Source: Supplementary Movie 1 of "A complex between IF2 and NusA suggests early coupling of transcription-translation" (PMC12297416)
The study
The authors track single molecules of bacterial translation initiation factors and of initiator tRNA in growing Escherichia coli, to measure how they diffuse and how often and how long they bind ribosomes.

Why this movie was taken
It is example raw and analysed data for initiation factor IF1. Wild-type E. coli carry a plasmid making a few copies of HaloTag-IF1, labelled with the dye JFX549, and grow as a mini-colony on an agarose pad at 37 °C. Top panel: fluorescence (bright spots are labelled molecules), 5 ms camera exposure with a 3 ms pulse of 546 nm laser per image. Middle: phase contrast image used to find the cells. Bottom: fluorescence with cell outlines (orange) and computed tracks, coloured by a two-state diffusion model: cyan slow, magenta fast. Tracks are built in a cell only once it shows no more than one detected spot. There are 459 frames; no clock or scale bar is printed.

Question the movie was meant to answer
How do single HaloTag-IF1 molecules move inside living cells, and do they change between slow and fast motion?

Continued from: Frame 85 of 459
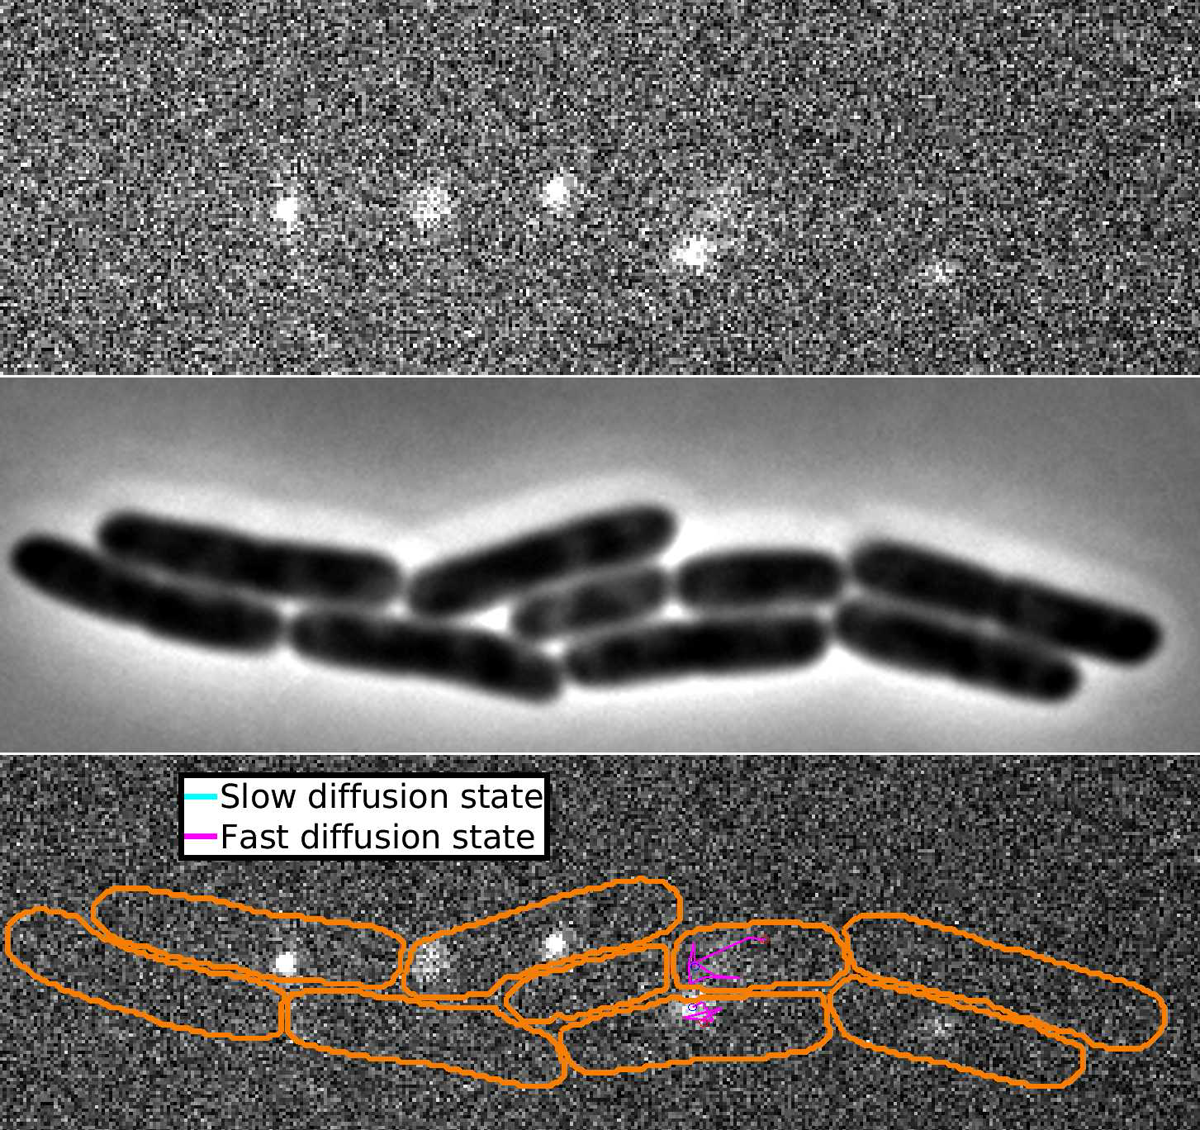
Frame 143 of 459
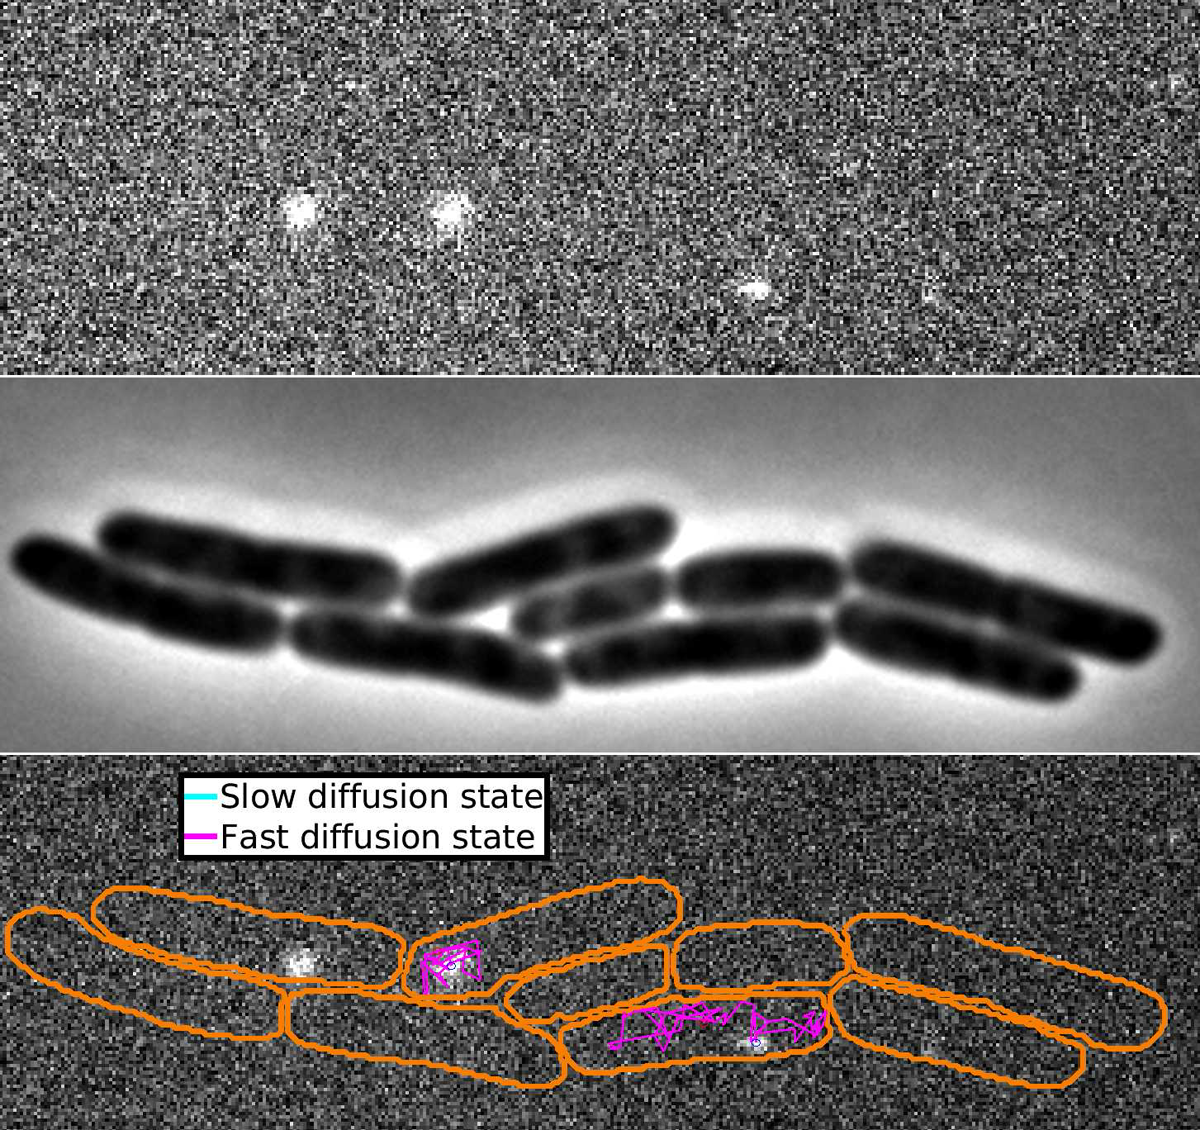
IF1 now shows that its earlier stay in one half of the cell below the short one was not anchoring. From that half it reaches the lower wall near one pole, returns through mid-cell, runs to the opposite pole and comes partway back. Its track spans most of the cell and stays fast, as expected for diffusion off the ribosome.

Thinning of the label opens two more cells to tracking, and both give fast tracks. In the cell above the short one, one of two molecules disappears, probably by bleaching. The other tangles within the polar region for some thirty images. In other work, ribosomes are enriched at the poles, so brief unresolved 30S encounters could hold it there, but chance and the closed pole could too. In the upper left cell, IF1 moves outward along the cell and back through broken tracks.

The cell to the right of the short one loses its IF1, probably to bleaching. The lower right-hand cell's faint molecule still shifts widely. No slow segment is drawn in the images examined.

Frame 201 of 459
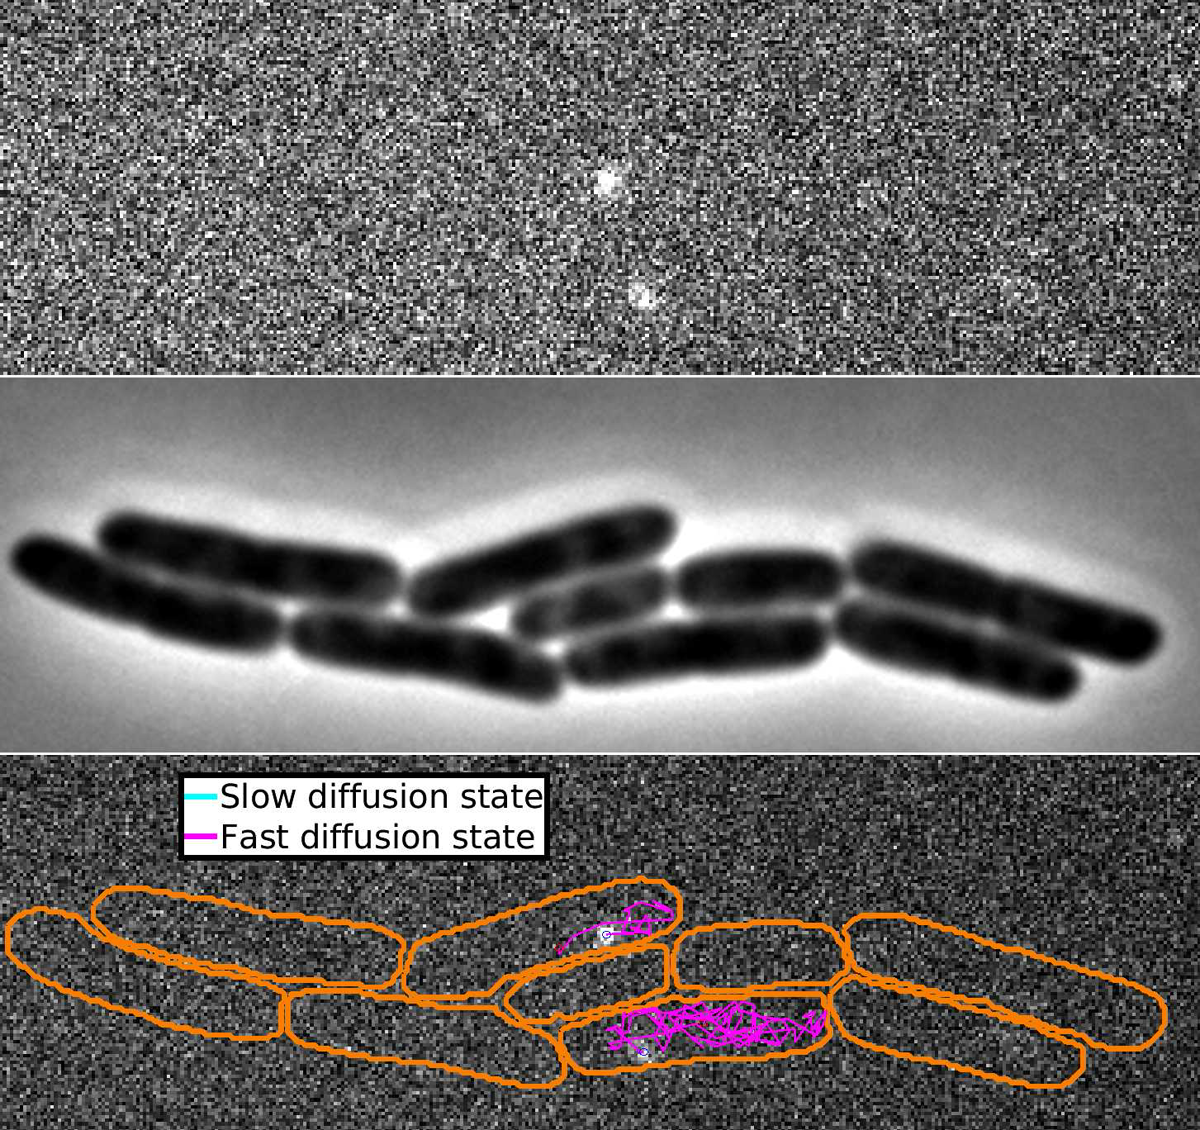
A faint IF1 in the lower right-hand cell now pauses and moves on, the clearest candidate yet for brief capture. After shifting through the near half of the cell, it becomes compact beside the shared wall, holds there for about seven images, then blurs and appears elsewhere. The model places a tiny slow track on the hold, though the track covers only the hold and not the movement before or after. Brief attachment to a 30S complex fits, but so would transient sticking at the envelope. The molecule ends as a diffuse signal toward the far pole, untracked.

The IF1 in the cell above the short one was not anchored at its pole. It stays in that polar region for about fifteen more images, moves to mid-cell, then reaches the opposite pole within roughly thirty images and heads partway back. Its first track ends around mid-cell, and a new track, probably the same molecule, is fast. Brief 30S encounters may still have prolonged the polar stay, but chance suffices.

In the cell below the short one, IF1 keeps one fast track throughout, filling most of the cell's length, and is now near the lower wall. It shows no prolonged binding, though encounters lasting only an image or two could be averaged into the fast class.

The upper left cell's last IF1 disappears in a single image and stays absent, probably bleached.

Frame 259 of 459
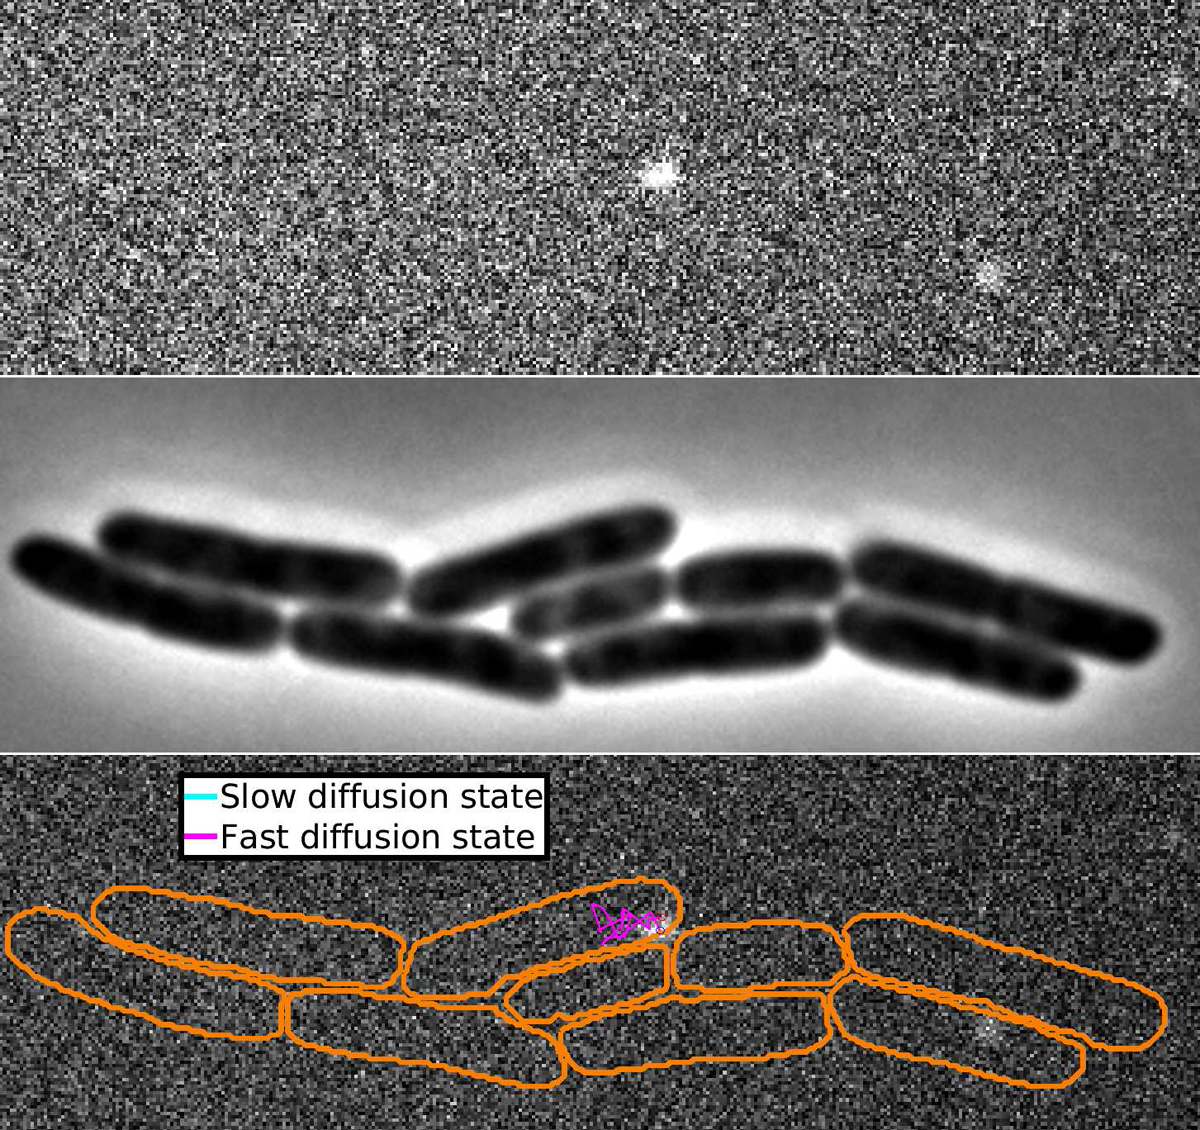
Only two clear mobile IF1 molecules remain. In the cell above the short one, IF1 stays within the polar half it had just reached for almost sixty more images. It keeps moving there: its signal is repeatedly stretched or blurred, so it is not held rigidly. The first fast track ends, and a new fast one, probably the same molecule, tangles over the same region. A second long stay near a pole could reflect repeated brief 30S encounters slowing its escape, but free diffusion in a cell this long also produces stays of this length.

In the cell below the short one, IF1 leaves the lower wall within a few images and returns to mid-cell, still on its long fast track. It vanishes within about two images of the track's end and stays absent. Bleaching is likeliest, so the loss gives no binding time.

The lower right-hand cell's dim IF1 wanders between the far pole and mid-cell, sharpening once beside the upper wall without a track. No slow track is drawn in this stretch. The spot at the lower left cell's outer pole still flickers on at one fixed point, as stuck dye would.

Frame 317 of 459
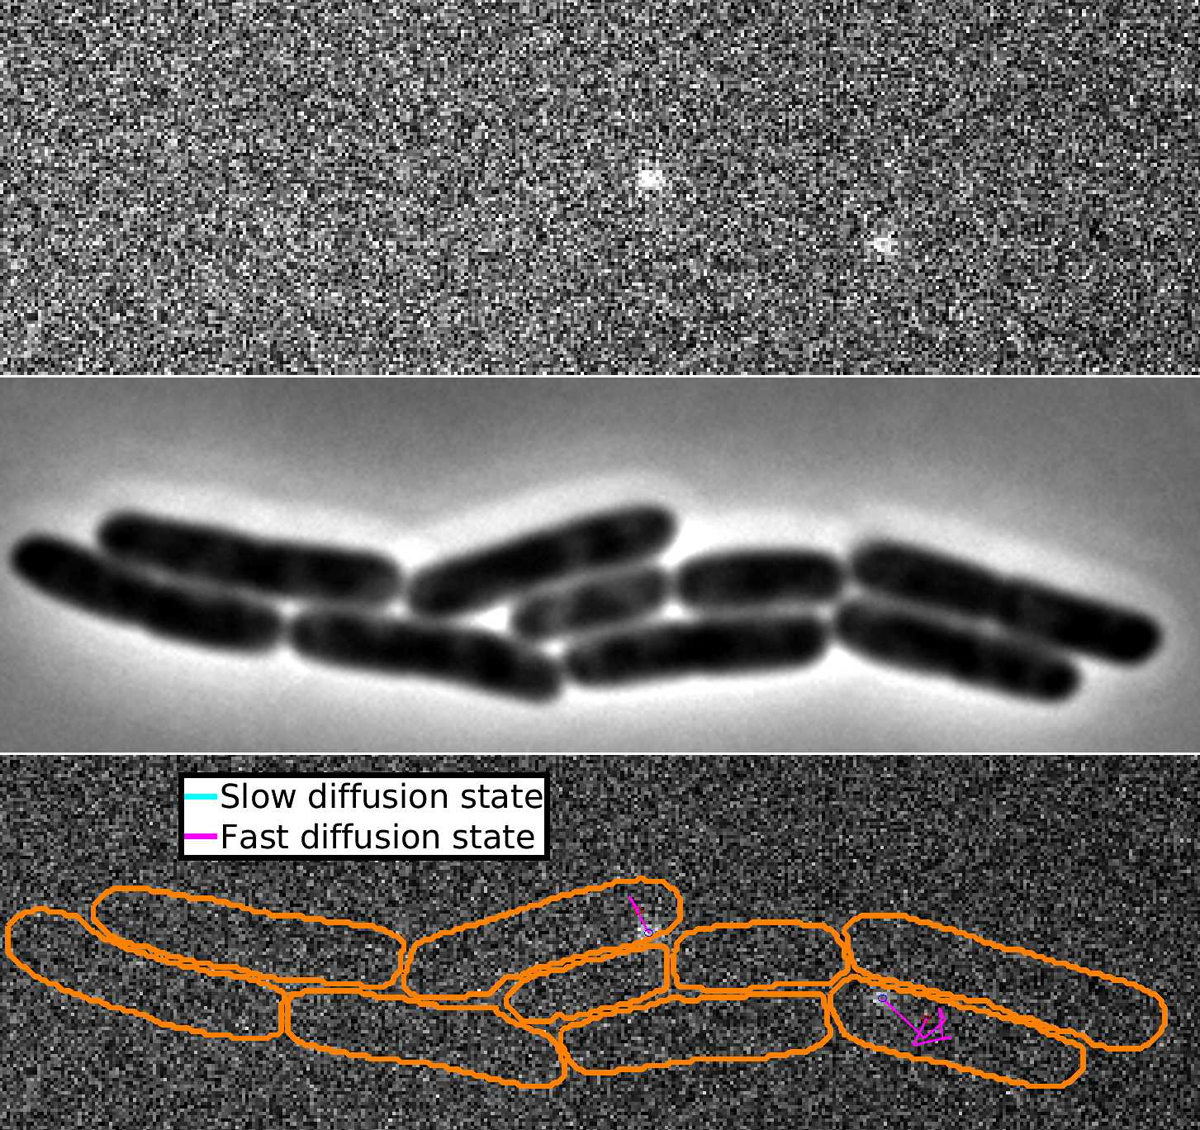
Lingering near a pole now looks less special for IF1. In the cell above the short one, the molecule leaves the far polar region within about ten images. It then spends roughly forty images around mid-cell, where a dense fast track builds up, before returning to the far polar half. Random diffusion can produce such local stays anywhere in the cell, which weakens my suggestion that polar ribosome encounters held it. IF1 is compact in some mid-cell images and broad in others, so it is not held rigidly; very brief 30S binding could still be hidden. A new fast track follows the break, probably the same molecule.

In the lower right-hand cell, the dim IF1 reaches the far end, passes mid-cell and enters the near half within about thirty images. Once compact enough to track there, it zigzags and makes a longer run to the shared wall, all classed fast. Both surviving molecules thus remain mobile, with no slow capture drawn in the images examined.

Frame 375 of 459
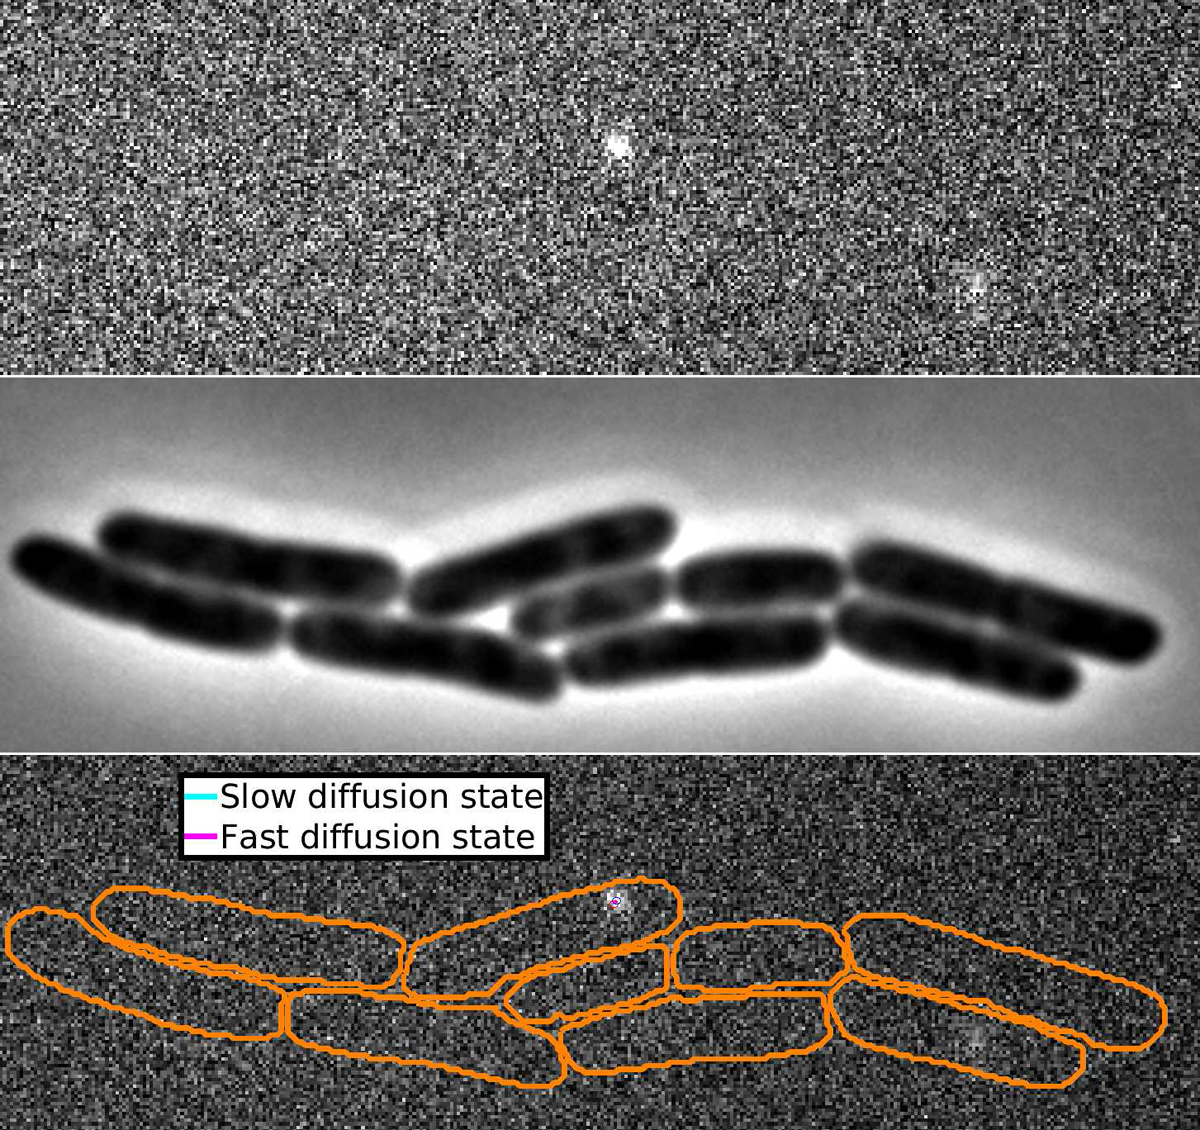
Both surviving IF1 molecules keep diffusing, with no slow capture drawn in the images examined. In the cell above the short one, IF1 is found in the far polar half throughout these nearly sixty images. A dense fast track builds there and ends, and IF1 then shifts toward mid-cell and partway back, compact in some images and stretched or broad in others, so it is not held rigidly. A tiny new track, apparently fast, has just begun. This return to the same half keeps brief 30S encounters near the pole possible, but the earlier mid-cell stay shows that chance can also produce such lingering.

In the lower right-hand cell, IF1's fast track ends, and within ten images the molecule lies beyond mid-cell. It later appears beside the shared wall, then ten images on is compact by the opposite wall, before blurring again. Such repositioning suits a mostly unbound factor; its faint, spread signal probably explains the missing track.

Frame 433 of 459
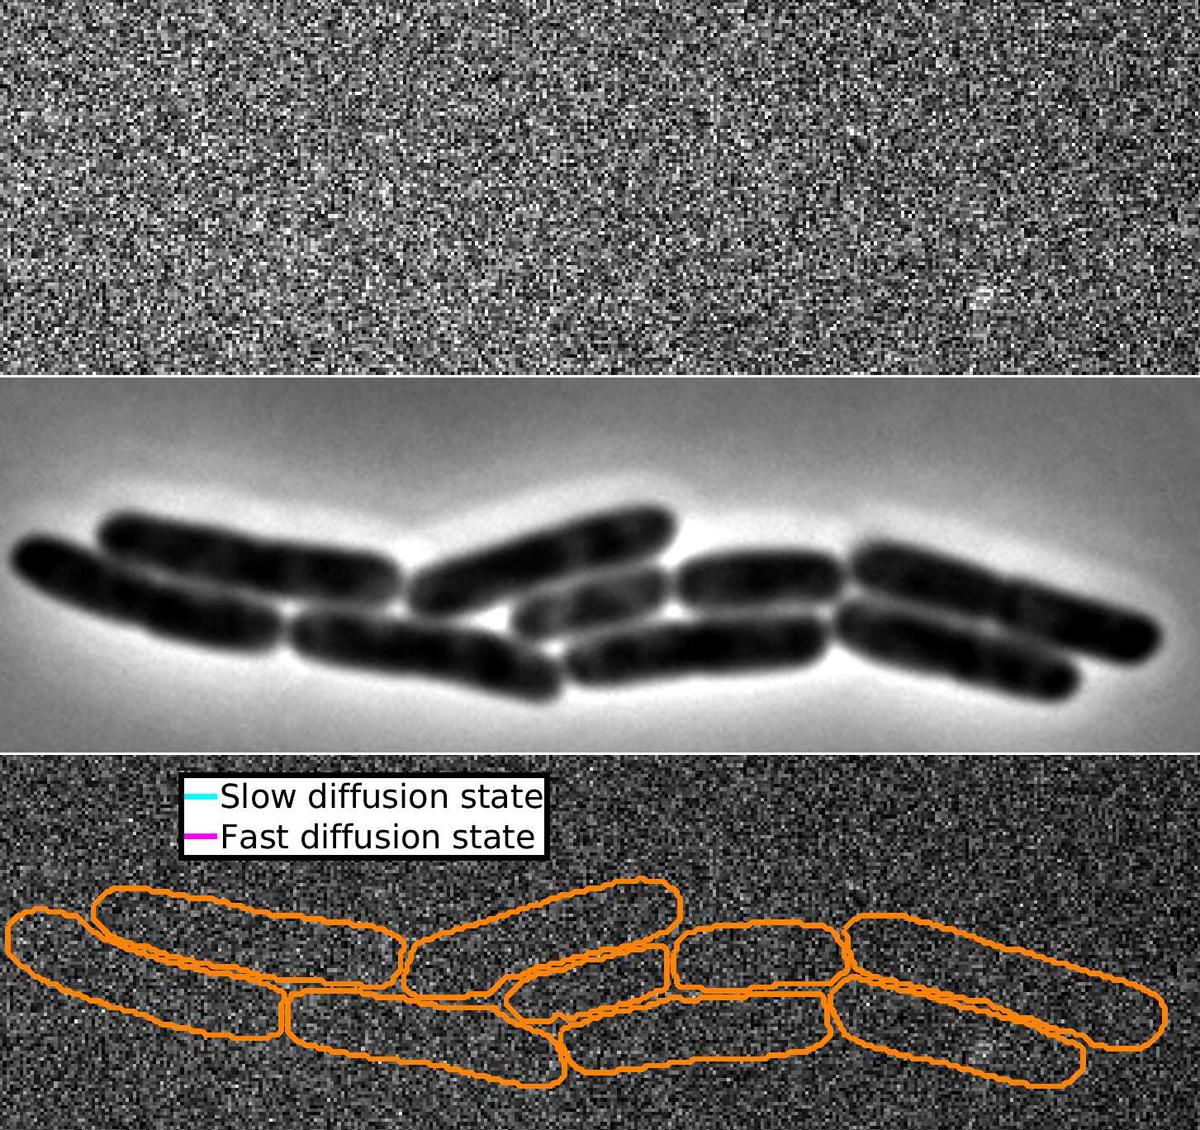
One labelled IF1 is left, and it still moves as a mostly unbound factor would. In the lower right-hand cell, IF1 runs from beyond mid-cell along the shared wall to the near pole within about thirty images. It spends about a dozen images in that polar end, compact in some, but keeps shifting between the pole tip and positions further in, then leaves along the opposite wall, so it is not held there rigidly. It then becomes almost undetectable and reappears, faint, beyond mid-cell. One pole visit and return within sixty images needs no directed transport or stable attachment, although brief 30S encounters could be hidden in the blurred images. No track is drawn on it, so its mobility is my reading rather than the model's.

In the cell above the short one, IF1 disappears about ten images after its new track starts and stays absent. Bleaching is likeliest, so that loss gives no binding time. With so little label left, the movie can add little more about how often IF1 binds ribosomes.

